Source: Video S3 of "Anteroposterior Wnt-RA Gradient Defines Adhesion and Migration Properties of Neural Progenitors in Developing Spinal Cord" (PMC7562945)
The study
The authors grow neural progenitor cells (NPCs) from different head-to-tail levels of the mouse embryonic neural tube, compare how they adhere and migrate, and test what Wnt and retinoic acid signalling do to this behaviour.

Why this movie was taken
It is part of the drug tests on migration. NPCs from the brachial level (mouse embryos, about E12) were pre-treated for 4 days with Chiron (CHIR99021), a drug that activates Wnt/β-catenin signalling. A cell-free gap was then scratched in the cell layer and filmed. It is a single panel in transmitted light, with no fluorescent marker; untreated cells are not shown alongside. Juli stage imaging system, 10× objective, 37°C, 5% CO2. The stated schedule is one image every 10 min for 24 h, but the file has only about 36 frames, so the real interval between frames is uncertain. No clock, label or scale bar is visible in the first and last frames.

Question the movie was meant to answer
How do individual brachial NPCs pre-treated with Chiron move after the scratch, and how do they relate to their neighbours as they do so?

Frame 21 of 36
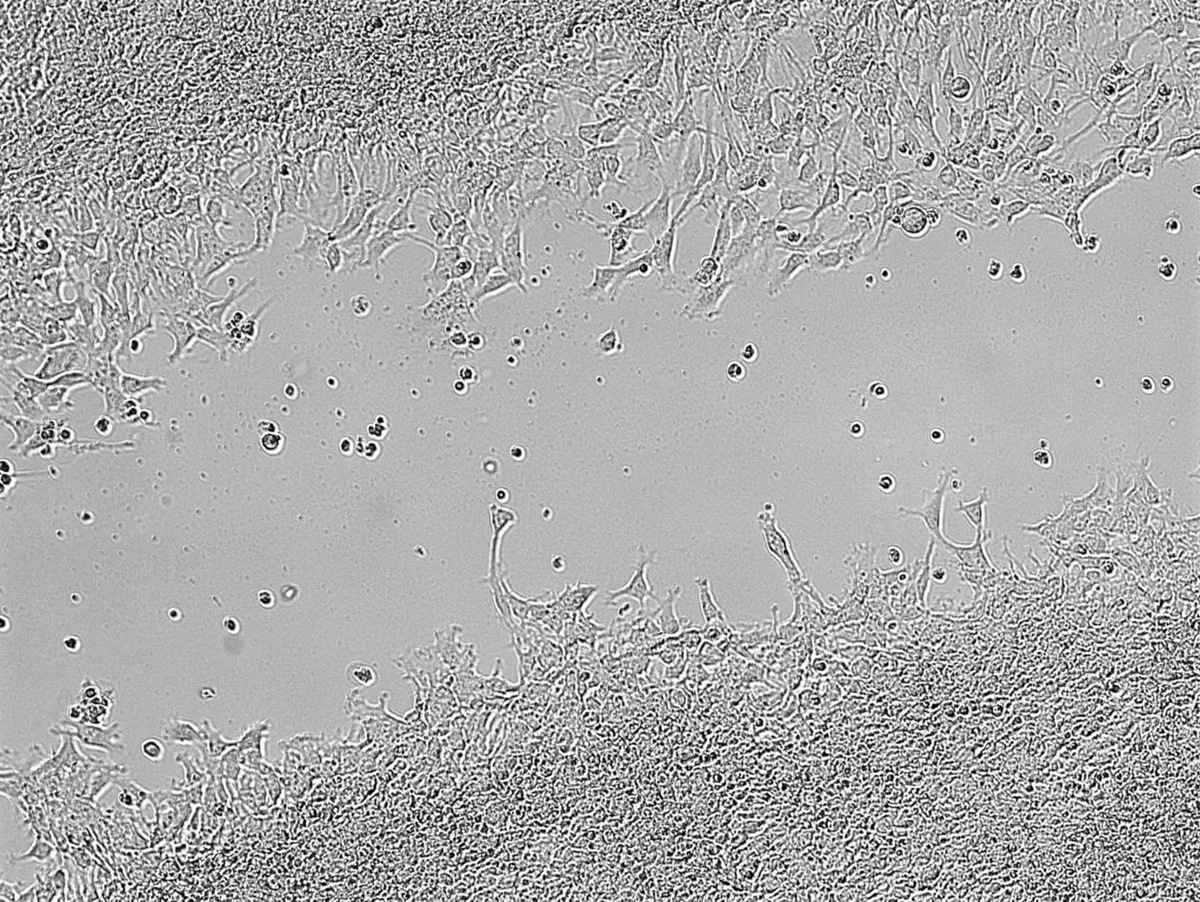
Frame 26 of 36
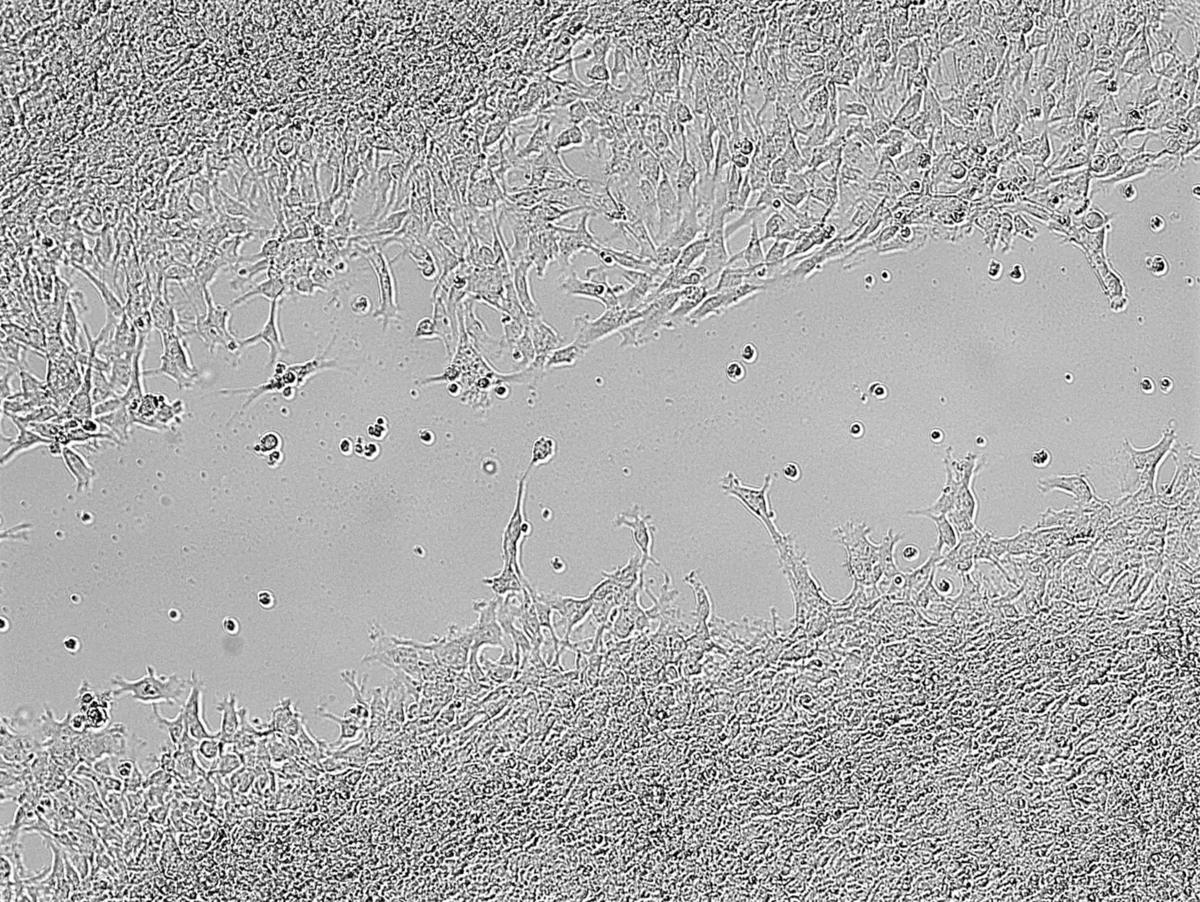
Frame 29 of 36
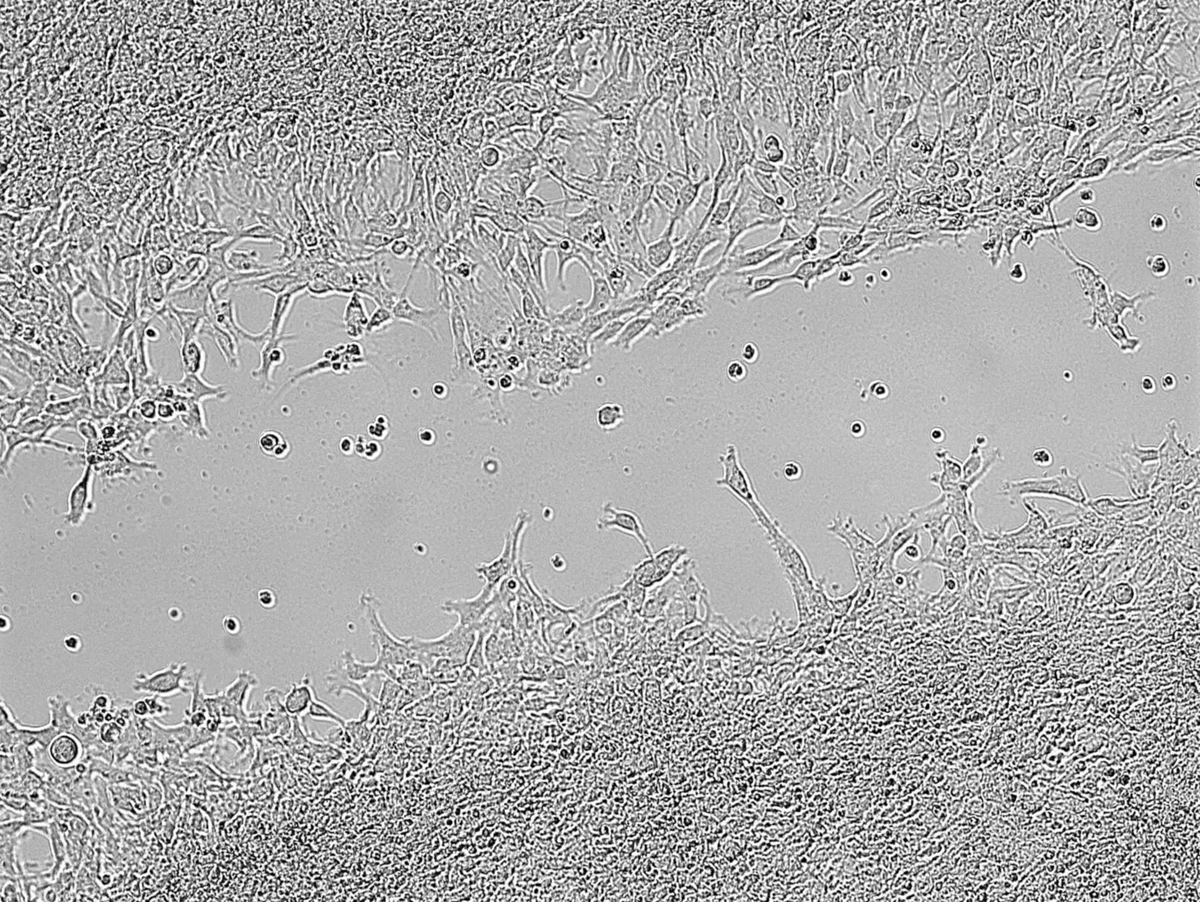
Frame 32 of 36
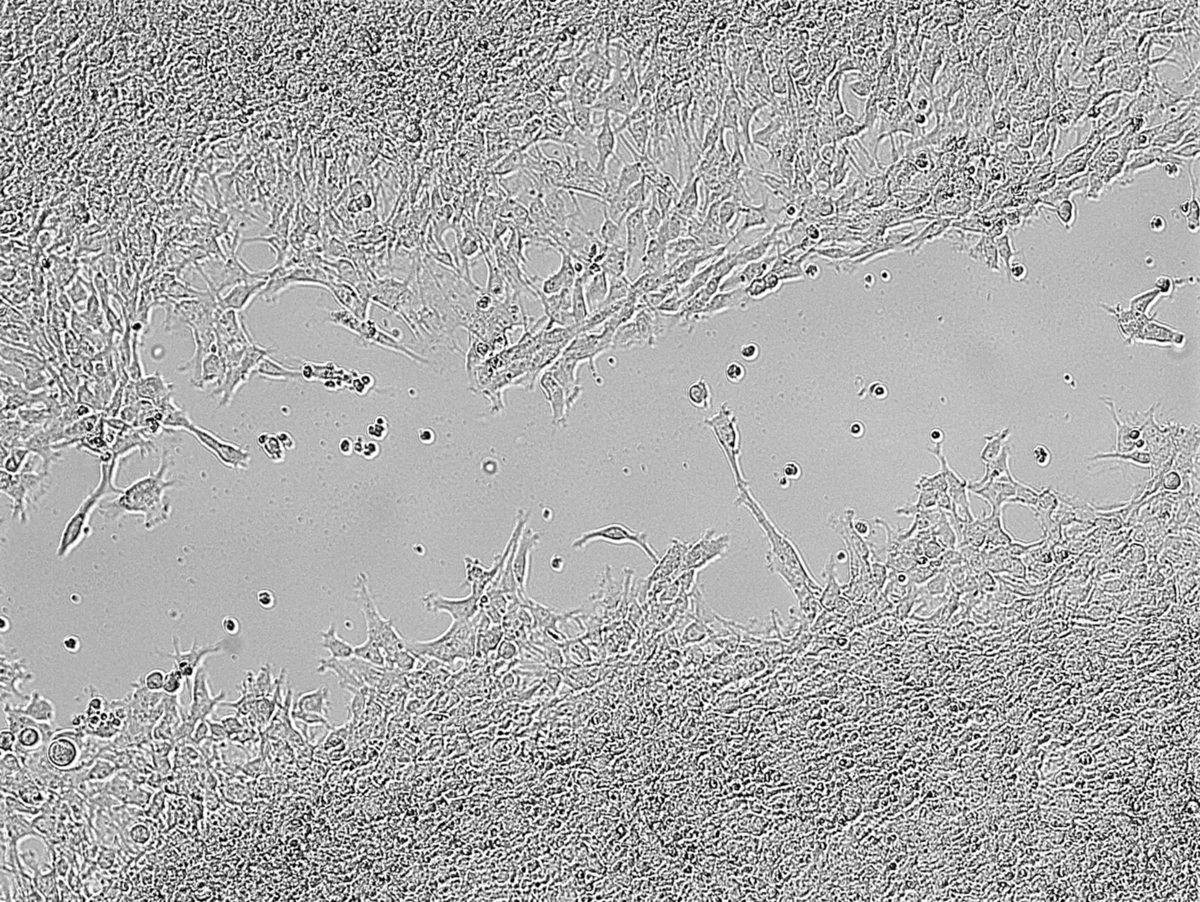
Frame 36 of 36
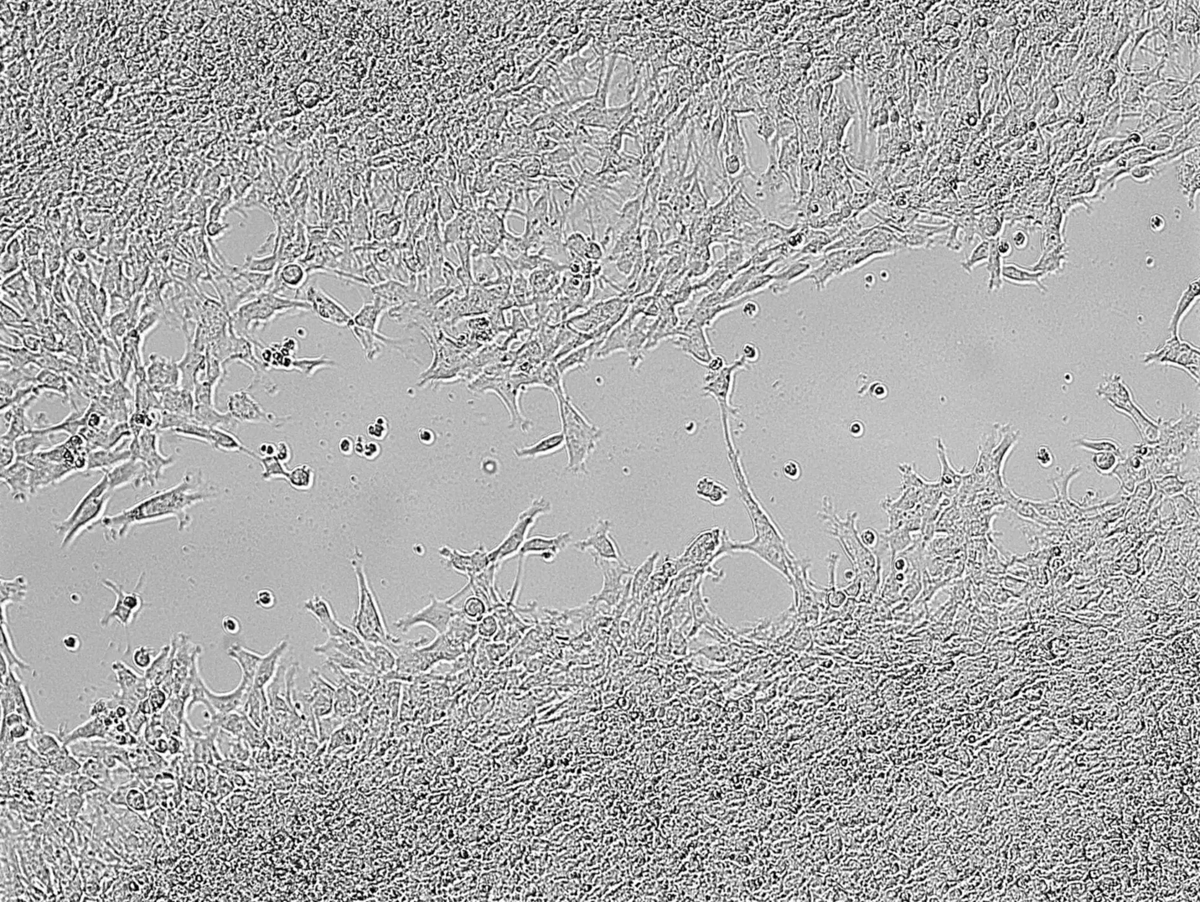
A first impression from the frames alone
A debris particle caught on the strand marks its recoil after the leader lets go. Frames: a small dark particle stays fixed ahead of the lower sheet from the start until about frame 21, when the leader's tip reaches it. From about frame 23 a dark body of similar size sits on the strand just behind the leader and barely moves until frame 27, while the leader goes on. By frame 27 the leader is free. The body on the strand then shifts toward the sheet, with the largest step at about frames 27-28 and smaller steps after, and is nearly still by about frame 31. Neighbouring debris does not shift the same way. Inference: the strand was under load and shortened with a slowing, viscoelastic-like or actively contractile recoil. The particle is a natural marker that separates this from simple thinning out of view. It is probably, not certainly, the same particle throughout.

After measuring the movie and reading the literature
Speck's backward ride does not show recoil
In one event, a speck of debris picked up by a leading neural progenitor cell ends up back at the cell sheet after the leader breaks away, but it began moving back before the break, barely moved in the interval of the break and later left the strand, so it cannot be read as a recoil marker.

What cannot be tested comes first: this transmitted-light file has no tension, myosin or actin readout, an uncertain frame interval, and a single event. The question is therefore narrow: does the speck record recoil of the strand? In this one case it does not do so cleanly.

A leader at the lower scratch edge climbs out on a stalk and meets a speck that has been still, apart from stage jitter, for 21 frames. The leader passes under it: the speck is on the head at frame 22, the neck at 23, and beside a follower cell's body at 25-27. It moves 25 pixels towards the sheet at frames 21-23, with the leader still attached.

The leader separates between frames 26 and 27. In that interval the speck moves 5.7 pixels and the strand's shoulder hardly changes. In the next, the follower's tip withdraws 25 pixels and the speck 34. This shortening is real, and it favours the first reader in part: prior load is not excluded. From frame 28 to 30, however, the tip is nearly still while the speck travels 33 pixels further back and turns sideways to another cell. A marker that leaves its material cannot give a relaxation curve.

I then asked whether touched debris usually goes rearward. It does not as a rule. In a census, 5 other particles were reached by cells: 2 went rearward with no leader loss seen, 1 was carried forward or sideways and 2 were unclear. One rearward particle moved 34 pixels in one interval, as far as the supposed recoil, so a step of that size does not need a broken strand. A speck on a second, unbroken stalk fell 54 pixels behind the leader's tip, then moved forward with it; its early identity is only probable. One loose particle drifted without any cell contact.

In the untreated brachial clip one leader may separate and the follower's place empties, but the follower cannot be identified afterwards, so nothing is claimed about Chiron.

Images may be 10 or about 40 minutes apart (inference), whereas recoil after hemocyte separation lasts about 20 seconds. The paper's scratch figures, including S4 with Chiron velocities and tracks, do not show rupture or recoil. Retraction after contact loss, contact tension and rearward surface transport are all in print. What remains is one follower's late withdrawal with debris aboard, cause untested: low interest.

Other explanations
1. Passive viscoelastic recoil of a loaded strand: about 15%. For: shortening follows the break; later steps are mostly smaller; fixed neighbours stay. Against: 5.7 px in the release interval; pre-release shift; particle outruns the tip and turns. Fast recoil (about 20 s in separating hemocytes, PMC4398973) would end within one frame interval; a break just before f27 would still leave the f27-28 step at least partly slow. Three or four points and an unknown interval do not allow a fit.
2. Active contractile withdrawal of the follower, with the particle carried: compatible with my account and not separable from loss of substrate adhesion here.
3. Different particle after f21: about 5%. A second mobile particle (537,446) passes nearby at f21-24 but is seen separately in f22 and f23.
4. Stage drift: excluded by fixed neighbours. Fluid drift: unlikely, since the particle follows cell outlines.
5. Thinning out of view: does not explain the 25 px withdrawal of the visible tip.

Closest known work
Nearest: PMC4398973 (passages opened). Linked hemocytes build lamellar tension; on separation lamellae recoil for about 20 s; laser cuts recoil at 65.8 um/min. Same: retraction after cells let go. Differs: collisions, seconds, direct tension test.
PMC5988567 (passages opened): laser ablation shows tension across neural crest contacts before separation. Differs: colliding pairs.
PMC5299216 (passages opened): beads on fibroblast lamellipodia move rearward at the speed of actin flow (46 nm/s). Same: surface object moving back from the edge. Differs: coated beads, single cells.
PMC12410839 (passages opened): single cells break from invading strands. Differs: cancer cells in channels; recoil not described in the passages read.
PMC2518865 (abstract only): virus particles travel rearward on actin-rich protrusions.
Left as new: nothing established; only the setting (1 event in Chiron-treated spinal cord progenitors).

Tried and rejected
Blind template tracking jumped to debris d558 after f27, replaced by seeded tracking. Texture tip detection is wrong at f26 (tether missed) and f35 (merged object), and those values were not used. General rearward carriage of touched debris: tested by census, only 2 of 5 clearly rearward, so not claimed as a rule. The stalk-2 speck as a clean control: weakened, because its early identity is probable only and it later moves forward with the leader. mmc5 as proof that the behaviour is not Chiron-specific: withdrawn; the follower cannot be followed with certainty. Relaxation fit not attempted. Duplicate test failed on memory, redone.

